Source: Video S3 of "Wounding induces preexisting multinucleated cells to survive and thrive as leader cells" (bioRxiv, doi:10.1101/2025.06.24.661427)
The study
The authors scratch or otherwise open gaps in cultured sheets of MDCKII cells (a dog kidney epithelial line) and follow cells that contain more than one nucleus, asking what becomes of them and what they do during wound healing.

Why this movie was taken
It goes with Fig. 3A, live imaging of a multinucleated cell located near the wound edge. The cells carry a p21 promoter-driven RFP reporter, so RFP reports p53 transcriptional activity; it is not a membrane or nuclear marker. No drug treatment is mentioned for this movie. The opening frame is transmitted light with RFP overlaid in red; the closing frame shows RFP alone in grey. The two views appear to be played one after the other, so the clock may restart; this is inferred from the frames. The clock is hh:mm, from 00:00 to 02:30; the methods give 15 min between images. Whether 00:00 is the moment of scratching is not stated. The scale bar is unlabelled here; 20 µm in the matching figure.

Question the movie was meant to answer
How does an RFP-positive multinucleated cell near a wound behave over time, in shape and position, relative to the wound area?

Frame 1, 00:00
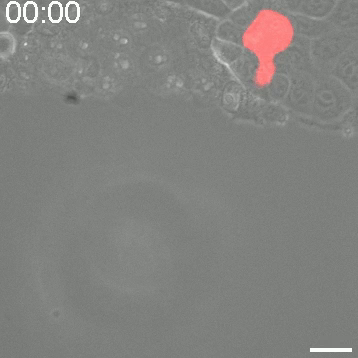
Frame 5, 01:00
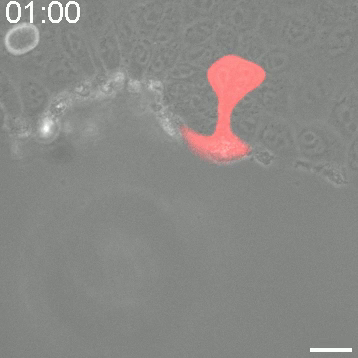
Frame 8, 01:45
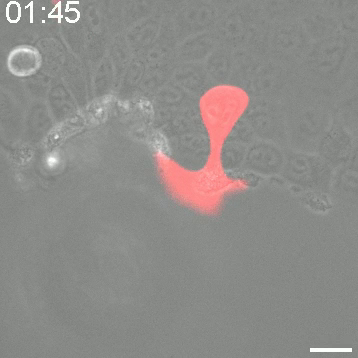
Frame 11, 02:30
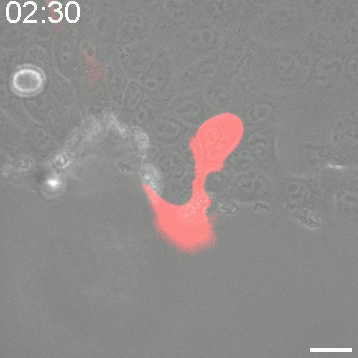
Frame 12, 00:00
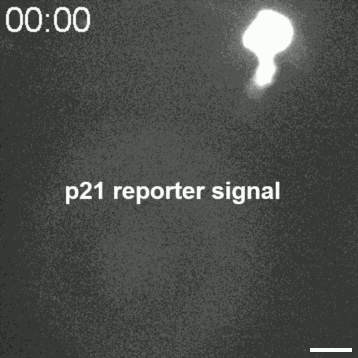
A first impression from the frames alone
A second-row cell with high p21-reporter signal gets through the margin row and takes over the front. Frames show: at 00:00 the cell lies behind edge cells but is already polarized, with a dim patch ahead of its tip in the reporter-only view. The process enters the margin by 00:15, and by 01:00 a broad front faces bare substrate. Known: leaders are often cells already at the edge, and follower cells can send cryptic lamellipodia under neighbours. Inference: an inner cell can become a leader by passing its front under or between edge cells, before its body arrives. Whether p53 output or multinucleation causes this is not shown.

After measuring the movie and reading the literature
Inner multinucleated cell reaches past wound edge
In this one filmed cell, a kidney cell with two nuclei sitting just behind a wound edge sends a foot past the granular material in front of it and spreads on the bare surface while its body stays behind, which is the result the source paper itself reports.

What cannot be tested comes first. This movie has no depth, and none of the paper's movies compares reporter-negative or mononucleate second-row cells at the same distance from the edge. So the route beneath neighbours, and whether two nuclei or p53 output matter, are not shown here.

What is seen, in 1 of 1 cell, is real and is the paper's own result. A cell with two visible nuclei starts behind the wound edge. Its bright tip is 19.5 um from the outer edge at 00:00, 7.1 at 00:15, 2.9 at 01:00 and 0 at 01:30; the thin front in the more sensitive grey view is 3.8 um beyond the edge by 00:30. The cell lengthens from 36.7 to 66.2 um and its foot widens from 11 to 41 um by 01:30. The sheet also advances, but lengthening relative to its own body cannot be drift. Saturation affects the halo at 00:00, not the later ruffled fans.

Two corrections to the first reader. Crossing falls between 00:15 and 00:30. And directly ahead lies a granular, shrinking body that looks like an injured cell or remnant, so vacated space may help. By 01:30 that body lies within the outline of the foot, with smooth foot around it. This fits passage underneath but does not order the layers.

Repeats are limited. In Video S2, 3 of 3 scratch-control cells reach the front by eye, mostly with the whole body, but only 1 of 3 gives a clear closing gap: one stays 11-14 um from the edge for 75 min and one is noisy. Under the PI3K inhibitor 0 of 3 reach the front, from unequal starts; one extends first. Unscratched cells show no directed foot.

The paper says that these protrusions come from multinucleated cells just inside the margin, citing this movie, and pass beneath mononucleated neighbours, with confocal sections of another cell. It reports enrichment of multinucleated leaders and their persistence without p53, though knockout sheets have about half as many leaders.

Earlier work has the parts: cryptic lamellipodia, followers electing leaders, p53/p21 in leaders.

By eye, the grey 02:30 panel of Fig. 3A matches the 02:15 frame. Left as new are only the timing numbers and the granular body ahead; one cell cannot say whether it chooses the exit point.

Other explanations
1) Injured edge cell vacates its place and the inner cell fills in: body ahead turns granular and shrinks; about 40% as a contributor, compatible with an under-route. 2) Cell already touched free substrate at 00:00 through a very thin lamella: dim patch ends 13.8 um short of the edge; about 10-15%. 3) Passage between rather than beneath, or foot over the remnant: the full overlap in a check argues against "between" but cannot order the layers; about 20%. 4) Glare or threshold creating the foot: moving ruffled outlines and agreement of both views argue against; under 3%. 5) Sheet drift: the cell lengthens relative to its own body by 80%; refuted as sole cause. 6) p53/p21 drives it: not testable here; multinucleated leaders still form in p53 knockout cells, but total leaders fall from a median of about 20 to about 10, so p53 is not irrelevant to leader number.

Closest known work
Nearest: source preprint 10.1101/2025.06.24.661427 (opened): same cell, same claim; left as new, only the gap-time numbers and the granular body ahead. PMC9091983 (opened, passages): p53/p21 raised in and sufficient for leaders after scratch, attributed to damage at the edge; mentions cytokinesis-impaired leaders in epicardium; no inner cell passing the margin in the passages read. PMC6110746 (opened, passages): cells 2-6 layers back show raised traction and pull on the marginal cell that becomes leader; differs because the follower stays behind. PMC8784505 (opened, passages): MDCK cryptic lamellipodia beneath the cell in front; same kind of route, no multinucleated takeover in the passages read. Searches in checks gave nothing closer in titles and openings.

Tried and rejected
Left-half drift locked to the static clock; right-hand strip used instead. Low grey contours dominated by glare. Median texture as a sign of overlap works only to 01:00, then dilutes as the foot grows. Automatic edge finding in Video S2 is noisy and fails in late and LY-294002 frames, so those counts are by eye. LY cells rejected as a negative control: unequal distance, dying. Reporter level not quantified: saturated.

